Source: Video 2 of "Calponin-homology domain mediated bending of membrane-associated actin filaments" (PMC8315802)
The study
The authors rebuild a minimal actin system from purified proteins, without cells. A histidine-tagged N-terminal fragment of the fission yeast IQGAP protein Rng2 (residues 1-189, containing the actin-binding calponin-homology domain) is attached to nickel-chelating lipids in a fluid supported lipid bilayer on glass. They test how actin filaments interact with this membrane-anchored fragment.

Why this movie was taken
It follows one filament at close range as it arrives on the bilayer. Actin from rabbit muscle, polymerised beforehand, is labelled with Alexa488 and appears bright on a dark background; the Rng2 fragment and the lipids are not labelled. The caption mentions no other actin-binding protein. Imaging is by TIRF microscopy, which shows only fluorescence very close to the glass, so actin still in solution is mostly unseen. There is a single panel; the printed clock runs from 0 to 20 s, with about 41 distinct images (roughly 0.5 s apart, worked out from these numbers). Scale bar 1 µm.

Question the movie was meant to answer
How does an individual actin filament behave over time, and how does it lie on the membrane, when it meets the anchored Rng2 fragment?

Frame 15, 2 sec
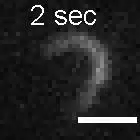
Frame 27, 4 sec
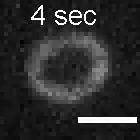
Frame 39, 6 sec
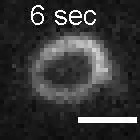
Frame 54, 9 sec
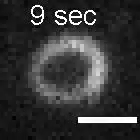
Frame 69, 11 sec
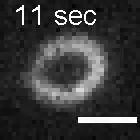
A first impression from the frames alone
Curling keeps one rotational sense for more than two turns. Seen: the front goes clockwise from the first-landed end, as imaged, through the first turn, the second (5 to about 12 s) and the start of the third (13 to about 15 s), without reversing even after pauses. Inference: if the membrane merely favoured any curved shape, the first turn could go either way, and later turns might simply follow it. A fixed chirality could instead arise if fragments bind the polar, helical filament asymmetrically and couple its twist or side-binding to in-plane bending. One filament cannot separate chirality from guidance by the first turn.

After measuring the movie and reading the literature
One filament keeps curling the same way round
One actin filament landing on a membrane coated with the Rng2 fragment winds in a single direction for about two and a half turns, which fits a curling direction set by filament polarity that the authors had already counted in 14 of 14 end-marked filaments.

Two tests that the idea needs cannot be run on this movie. The filament in Video 2 has no end marker, so its sense cannot be checked against its polarity, and a single ring cannot separate chirality from guidance by the first turn.

What is seen is clear. A pre-formed actin filament is laid down progressively on the bilayer, and its landing front can be followed round the ring. The front starts at the upper left at about 0.5 s and moves clockwise on screen. It finishes the first turn near 4.5 s and the second near 12.5 s, and reaches 135 degrees into the third at 16 s, about two and a half turns. It slows at the lower right between 6.5 and 9.5 s and resumes in the same sense. A signed front-motion score is strongly clockwise against shuffled images (0.62 to 0.83, p = 0.003). After 16 s the tail lies almost straight outside the ring and does not curl before the movie ends.

In the other close-up movies, five of eight panels give one significant direction, all anticlockwise, so the test detects the opposite direction too. Three did not give a usable result: Video 3 and the right panel of Video 4 have too few images, and the right ring of Video 6 fills in almost evenly. By eye both filaments of Video 4 curl anticlockwise from the marked plus end, but only one is significant by measurement. Video 2 is thus the only clockwise front, one of six. It fits the plus-end rule only if it landed minus end first; a mirrored image or an exception is not excluded.

The paper supplies the count that matters: 14 of 14 marked filaments curl anticlockwise from the plus end, with the membrane tag at either end of the fragment. The authors conclude that the fragment's sequence sets the chirality, and suggest asymmetric binding that produces kinks in one direction. They also show second rounds nested in first rounds, and the caption of Video 2 announces multiple rounds of curling. A review repeats the handedness. The remaining figures of this assay that I opened score curvature and ring number but not sense.

So the observation is confirmed for one filament. That sense depends on polarity is well supported by the authors' count and only weakly by my own measurements. The molecular cause is untested, and an inflection in one formin-grown filament and the straight tail here suggest a strong bias rather than a rule at every point. The effect and the suggested cause are both in the source paper. All that is left is a description of one unmarked filament, so I score it low.

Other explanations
1. Guidance by the first turn. For: second turn concentric and inside the first (same in the paper). Against as sole cause: does not explain the first turn or 14/14. Probably contributes to turns 2-3; sole cause 0.07. 2. Chance first bend kept by elasticity. Against: 14/14 one way (two-sided binomial about 0.0001, my arithmetic). 0.02. 3. Artefact or a second filament joining for turn 3 or the tail. Against: fixed ring, continuous front, stepwise intensity; joining not fully excluded. 0.05. 4. Video 2 is mirrored or a true exception to the plus-end rule. For: it is the only clockwise front, 1 of 6. Against: the Methods passage read gives one TIRF set-up, and minus-end-first landing explains it simply. No test possible; 0.15.

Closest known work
PMC8315802 (source, opened): nearest; same protein and assay, fixed sense relative to the plus end in 14/14, and multi-round rings. Left as new: only the description of this unmarked filament as clockwise for 2.5 turns. PMC10111394 (review, opened): repeats that the Rng2 domain bends filaments consistently anti-clockwise. PMC9610768 (opened at passages): Rng2 domain shortens the actin helical pitch (abstract), a possible twist route; no handedness in the passages read. PMC12867714 (opened at passages): clockwise chiral actin paths and rings, but motor-driven by myosin XI. PMC10374968 and PMC10646037 (abstracts only): class-I myosin chiral motion, motor-driven.

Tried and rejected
Counting S against C shapes in Video 1: wavy shapes exist by eye, but filaments cross and are unmarked, so no count. Third-turn radius: too noisy. Tail as a reversal: nearly straight, so it shows stopped curling, not opposite curling. Independent direction in Video 3 and Video 4 right: not significant, too few images; Video 6 right: -0.23, -0.16, -0.02 at lags 1-3, ring fills in almost evenly. An earlier draft counted all three marked filaments as agreeing; narrowed to two by eye, one by measurement.

